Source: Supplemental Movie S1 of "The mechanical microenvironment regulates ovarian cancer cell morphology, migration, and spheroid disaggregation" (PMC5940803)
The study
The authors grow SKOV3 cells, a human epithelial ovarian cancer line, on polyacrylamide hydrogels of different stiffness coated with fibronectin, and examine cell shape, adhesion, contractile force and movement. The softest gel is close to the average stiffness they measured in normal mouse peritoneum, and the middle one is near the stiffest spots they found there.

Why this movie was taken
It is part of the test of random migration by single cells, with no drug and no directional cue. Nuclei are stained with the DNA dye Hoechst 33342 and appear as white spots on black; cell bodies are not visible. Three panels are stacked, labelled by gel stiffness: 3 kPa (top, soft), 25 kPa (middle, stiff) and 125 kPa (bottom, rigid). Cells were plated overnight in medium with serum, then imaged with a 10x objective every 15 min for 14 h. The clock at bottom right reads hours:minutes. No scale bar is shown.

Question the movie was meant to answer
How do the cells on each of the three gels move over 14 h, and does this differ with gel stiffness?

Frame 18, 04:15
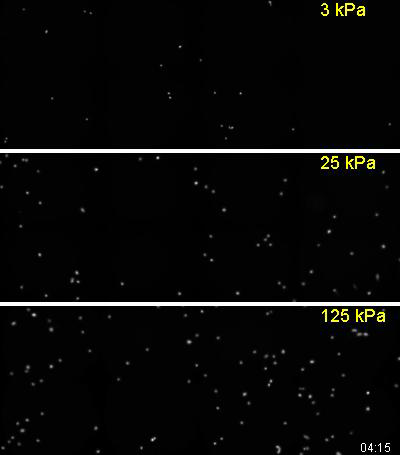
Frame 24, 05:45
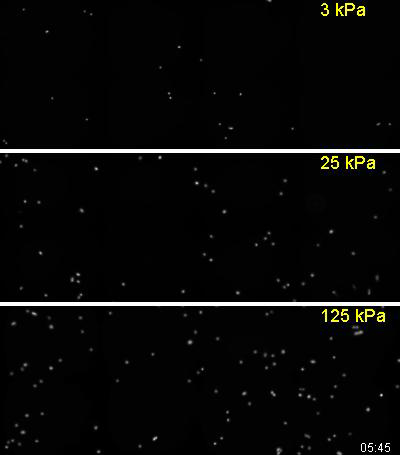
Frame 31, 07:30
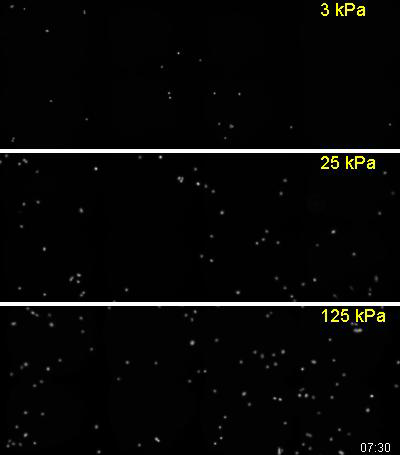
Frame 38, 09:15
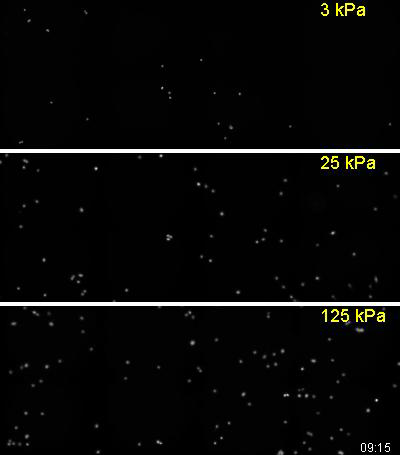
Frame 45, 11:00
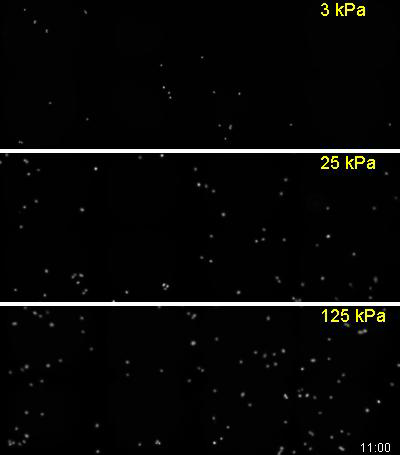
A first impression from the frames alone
Several fast travellers head broadly toward the same side of the field, at different hours and on two different gels. Seen: the fast 25 kPa cell from under the label, the bright 25 kPa cell that leaves at 04:45, the clump and the 3 kPa cell that runs from about 07:15 all have a strong shared component of heading, while slow neighbours move in varied directions. Inference: this suggests an external bias such as convection, flow or gravity on a tilted surface acting on weakly held cells. If so, the random-migration data contain a hidden, non-random population that could inflate speeds on softer gels. The sample is small and paths are not identical.

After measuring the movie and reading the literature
Fast cells drift one way, then vanish from figure
Five of the six clearly tracked fast objects on the two softer gels travel toward the same lower-left side, probably because loosely held cells are carried or rolled rather than crawling (cause untested), and all six are mostly missing from the paper's own track map of the same fields.

The tests that would settle cause (beads, a rotated plate, cell-body images, replicate fields) are not in these files. What follows separates what is seen from what is inferred.

Seen. Most nuclei creep or stay put. A few on the two softer gels travel about 7-12 pixels per 15-minute frame on nearly straight paths. One selection rule applied to all panels finds six such objects on 3 and 25 kPa; five head down-left (3 of 3 on 25 kPa, 2 of 3 on 3 kPa). The sixth runs right, then returns left. Including it, alignment is R 0.84, p about 0.01, chosen after seeing the movie. On 125 kPa the rule gives two weak bursts, neither down-left. Stationary neighbours shift less than a pixel, so the frame is not drifting.

Inferred. Passive transport of poorly held cells fits best, about 75%. Two cells on different gels shared a heading in the same frames. A three-nucleus clump keeps its spacing while it turns and foreshortens. One nucleus appears in empty mid-field, probably settling from the medium. Against this: the off-heading sixth object, a creeping pair moving right, a cell that was held 28 frames before leaving, and a 40-degree difference between two objects on the same gel at once, which rules against uniform flow. Tilt and convection cannot be told apart, and active amoeboid movement is not excluded.

The reader's further inference, that this group inflates speeds on softer gels, is not supported. Figure 5A maps the same fields. Compared by eye with my projection, ordinary tracks match, but all six fast objects are mostly or wholly absent, including long stretches at rest when they were not dim. Some fast dots and a creeping pair were kept, so the rule of omission is unclear. The migration Methods state no exclusion. The clump's displacement is more than twice the largest tracked on 125 kPa, yet the plotted 25 kPa maximum is below the 125 kPa one; it was probably not plotted, though only 40 cells were sampled. The likely reason is that loose cells were dropped as not migrating, sensible but unstated.

The other two movies cannot test this. Supplementary Figure 2 shows adhesion depends on fibronectin and that some round cells remain even on rigid gels, but nothing on drift. The nearest opened method paper, PMC7564475, concerns track inclusion, not shared headings. Biologically this is most likely a handling artefact. Its use is a caution: Movie S1 and Figure 5A do not show the same set of cells.

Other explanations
1. Active fast rounded (amoeboid) migration, about 15%. For: long rest then run, re-anchoring, one reversal. Against: shared heading in 5 of 6, tumbling clump, mid-field arrival. Not excluded, as no cell bodies are visible.
2. Chance alignment of a few objects, about 7%. For: post hoc, n=6, p about 0.01. Against: same rule finds no alignment on 125 kPa (0 of 2, too few to weigh much).
3. Directional cue (durotaxis, chemotaxis), about 3%. Against: slow movers weakly aligned (R 0.20-0.28); no cue applied.
4. Stage, frame or stitching shift: excluded by stationary neighbours.
Within passive transport, tilt or gravity fits one steady heading on two gels; convection fits wandering paths. Not separable here.

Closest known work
Nearest opened: PMC5940803 (source). Same movie; fast objects not discussed and mostly absent from Fig. 5A.
PMC7564475 (opened by keyword): single-cell motility on substrates; advises visual inspection and says cells outside input ranges are excluded. Same concern over which tracks count; passages read say nothing on shared heading or passive transport.
Abstracts only: PMC11355451 (stage drift; here most cells stay still), PMC10202939 and PMC6853323 (amoeboid or weakly adhesive cancer cells in 3D; support the active rival only in general).
Searches found no report of directional rolling of loose cells on polyacrylamide gels. What is left as new is only a note about this movie: the common heading and the mismatch with Fig. 5A. Drift of loose cells is general laboratory knowledge; I did not find it stated in print.

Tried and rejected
Stage drift (rejected). Bias of all cells (only weak alignment of slow movers). Uniform instantaneous flow (disfavoured). Brightness threshold as cause of Fig. 5A gaps (rejected). Nuclear size as a sign of rounding: inconclusive, 4-8 px area; cell A's apparent enlargement may be a neighbour. Clump triangle-angle tracking failed in several frames; by eye only. Stricter p-values from hand-picked lists demoted in favour of the rule-based count. No scale bar, so speeds stay in pixels.

